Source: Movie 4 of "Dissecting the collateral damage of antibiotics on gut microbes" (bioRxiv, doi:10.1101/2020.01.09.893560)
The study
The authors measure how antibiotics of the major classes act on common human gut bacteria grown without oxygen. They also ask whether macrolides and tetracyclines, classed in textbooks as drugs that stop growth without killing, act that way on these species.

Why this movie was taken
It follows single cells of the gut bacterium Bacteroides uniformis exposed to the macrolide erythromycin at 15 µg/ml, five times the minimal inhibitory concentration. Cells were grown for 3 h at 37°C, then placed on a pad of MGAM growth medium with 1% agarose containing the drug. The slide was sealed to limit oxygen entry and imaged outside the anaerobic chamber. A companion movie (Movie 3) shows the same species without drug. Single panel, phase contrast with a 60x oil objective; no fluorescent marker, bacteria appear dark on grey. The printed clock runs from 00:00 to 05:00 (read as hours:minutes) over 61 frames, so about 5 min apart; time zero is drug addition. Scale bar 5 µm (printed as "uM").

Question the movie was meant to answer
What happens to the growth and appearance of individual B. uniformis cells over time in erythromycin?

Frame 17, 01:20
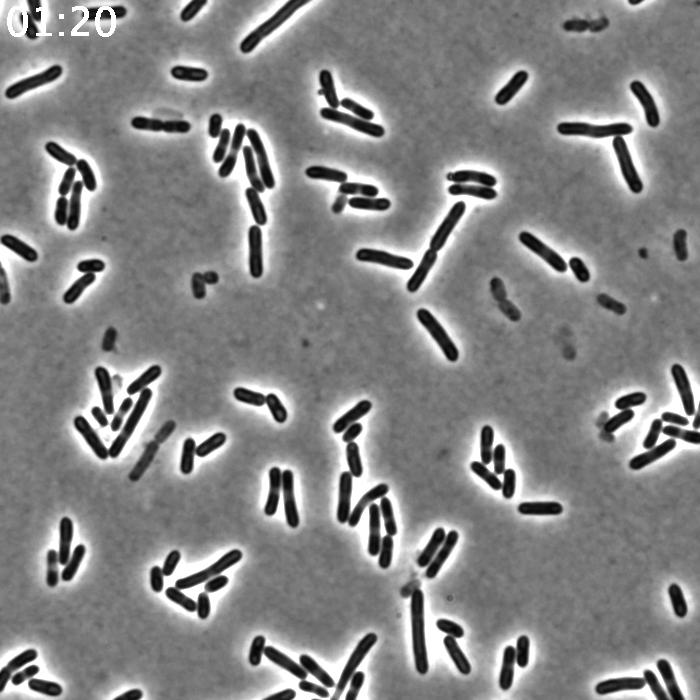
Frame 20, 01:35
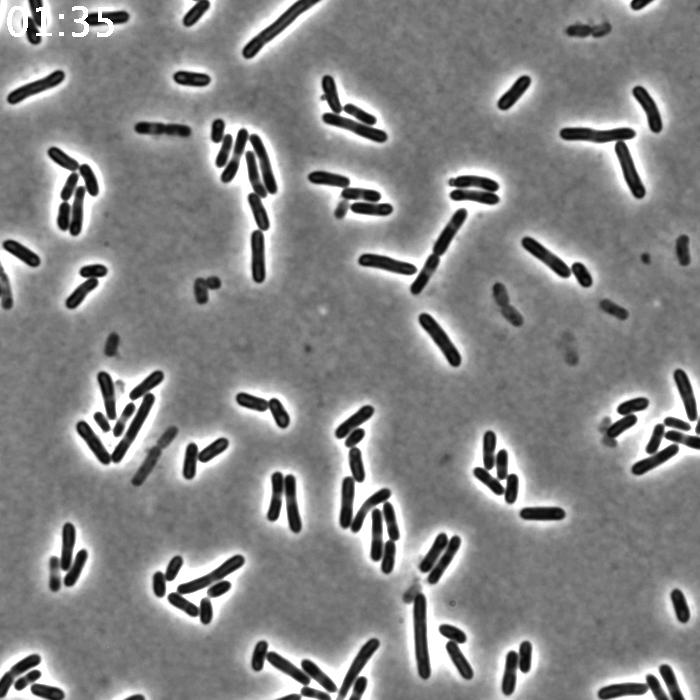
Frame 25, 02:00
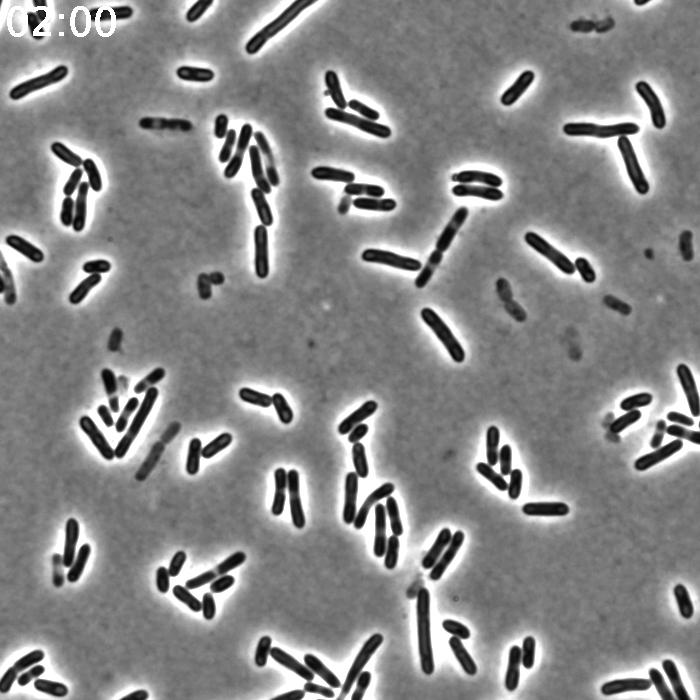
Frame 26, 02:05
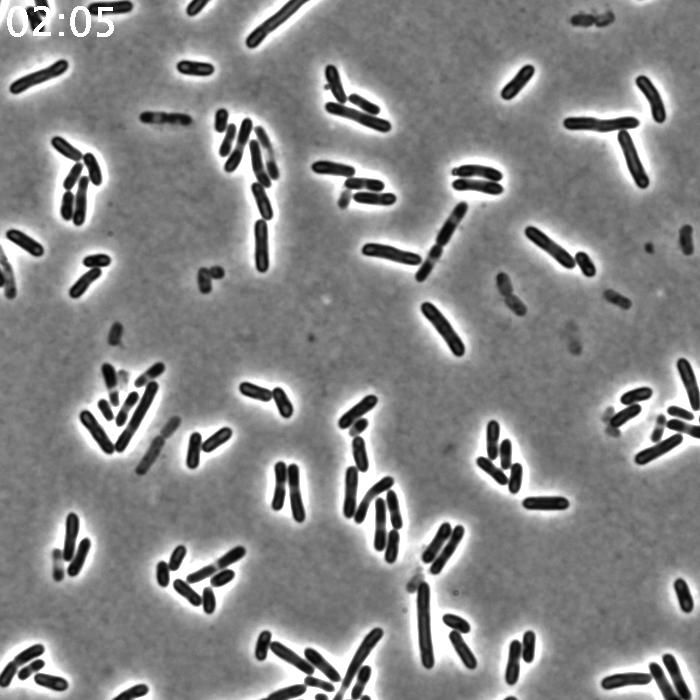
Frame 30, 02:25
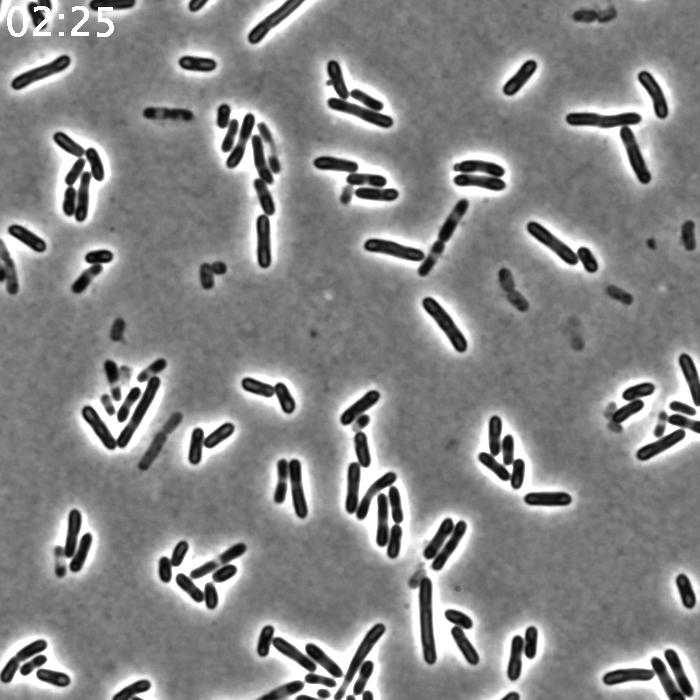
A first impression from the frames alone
One rod keeps elongating long after the population has arrested in erythromycin. Seen: this rod stays dense-edged and haloed to 05:00. By the tracked lengths it gains about 15% after 01:20 and nearly 80% overall, while comparable isolated rods stop and then band. Its core becomes paler without discrete gaps, and its short neighbour collapses in the same surroundings. Established: translation block normally starves growth. Inference: the cell may accumulate less erythromycin (porin or efflux state) or keep some translation. It may also be expanding its envelope faster than it makes cytoplasm and so diluting its contents. Such a cell is a candidate for tolerance and regrowth after washout. It is a single clear case, and the pale core could be optical shade-off.

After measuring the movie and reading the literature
A slow-to-stop rod at the upper extreme
One gut bacterium in erythromycin lengthened by about 74% before almost stopping, but it sits at the top of a continuous spread rather than in a class of its own; in this one field, cells still intact at 5 hours had grown somewhat more early on, and whether any of them survive is untested.

The tests that would decide the first reader's interpretation (drug level, translation, and regrowth after washout) cannot be run on this movie. What can be tested is whether one rod really grows on alone.

The lengthening is real. After drift correction the rod goes from about 2.95 to 5.1 µm, +74% overall and +14% after 01:20, at three thresholds and with 0.13 px scatter. Ghosts in the same frames do not lengthen. It never bands, while its touching short neighbour does.

It is extreme but not alone. It ranks first to third of 49-55 cells depending on the window, and the seven banded rods tracked carefully gained less after 01:20, 2.5-9.8%. The median cell gained only 2.4% over frames 17-32. Yet two other unbanded cells gained more than this rod by the end, a fourth nearly as much, and banded cells reach similar rates without a gap. About 10 of 64 traced cells are unbanded at 05:00. The rod itself slows from 42 to 0.5 %/h, with 0.3-0.8 %/h in the last 50 min, so growth has almost ceased.

The pale core does not single it out, as many other unbanded cells have one. Halo strengthens and width stays nearly flat as the core pales, which suggests shade-off more than dilution, but clipped images cannot measure mass.

The best reading is a continuum: residual elongation runs down at cell-specific rates, then each cell bands abruptly. One result goes against a purely random tail. Cells still unbanded at 5 h had grown more over frames 10-17 (5.8% in 9 cells vs 3.9% in 45; p = 0.004, or 0.009 without this rod). The link fades later (frames 17-32, p = 0.06), was found after trying three windows, and comes from one field of clustered cells. It is a lead only; its cause is untested.

Late elongation did not recur in B. vulgatus with drug: none of 9 rods gained more than about 3% after 01:20, though abrupt banding did recur. Untreated cells grew at 100-112 %/h.

Survival is unknown. In culture, B. uniformis counts drop about five logs by 5 h (Extended Data Fig. 5), while about one cell in six here looks intact, so appearance is probably a poor guide to viability.

The paper reports lysis, shrinkage and bulk OD, and compares growth with survival between species only. The nearest opened study follows B. subtilis cells in chloramphenicol. What is left as new is the measured spread in one macrolide-treated field. Low interest.

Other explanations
(a) Tolerant or low-drug cell: needs washout and a drug or translation label, neither possible here. FOR: extreme gain, no banding, and the early-growth association above. AGAINST: growth almost stops; no separate class; in culture B. uniformis CFU fall about five logs in 5 h (Extended Data Fig. 5) while about 10 of 64 cells here still look intact, so intact probably does not mean viable (inference; pad vs liquid). Less drug in this cell: about 12%; true survivor: <5%.
(b) Envelope outruns cytoplasm and dilutes it: needs quantitative phase. Rising halo and flat width argue against it, but the images are clipped 8-bit, so mass cannot be measured; mild dilution about 10%.
(c) Drift, focus or threshold artefact: ghosts, three thresholds and low scatter exclude it; <2%.
(d) Merging with the neighbour: spoils blob segmentation after frame 34, not the axis kymograph; <3%.
(e) Oxygen leakage or local pad differences set the rate: not separable; the control ends near 02:35. The short neighbour touching this rod bands, which argues against a purely local cause.

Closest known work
Nearest opened: PMC9437589 (passages read): B. subtilis single cells in chloramphenicol; mass and surface growth strongly reduced while MreB-based wall insertion stays high. Same: single-cell growth followed after translation block. Differs: species, drug, quantitative phase.
Source preprint 10.1101/2020.01.09.893560: same movie; lysis and bulk OD, no single-cell growth.
PMC8009875 (passages): E. coli shape under low chloramphenicol; mostly sub-MIC.
PMC13340145 (passages): elongated subpopulation of Weissella cibaria in sub-inhibitory chloramphenicol, linked to RelBE; different dose, organism and imaging.
PMC12758538 (passages): chloramphenicol as 'disrupted' growth arrest with variable regrowth lags; no elongation in the passages read.
PMC7970330: opened, nothing relevant in the passages returned.
Left as new: only the measured decay of elongation, its spread, and the tentative early-growth/late-banding association in macrolide-treated B. uniformis. Ten searches returned no such measurement; the search covers titles and abstracts only.

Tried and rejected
Blob tracking merges the rod with its neighbour after frame 34. My first test, gain over frames 17-32 against banding time (rho 0.14, p 0.34, n = 51; length at 01:20 rho 0.22, p 0.12), found no link, but it excluded cells banding before frame 34; earlier windows did find one, so my earlier statement that growth does not predict banding is withdrawn. Fixed axes give bad late lengths in a few cells (e.g. 34, 59). Step detection mislabelled some unbanded or moving cells; these were reassigned by eye, unblinded. A check returned nothing and was rerun. Sampling of late gain to the end of each cell's record is biased toward unbanded cells, which are observed longer. Integrated density not used, because halos clip.

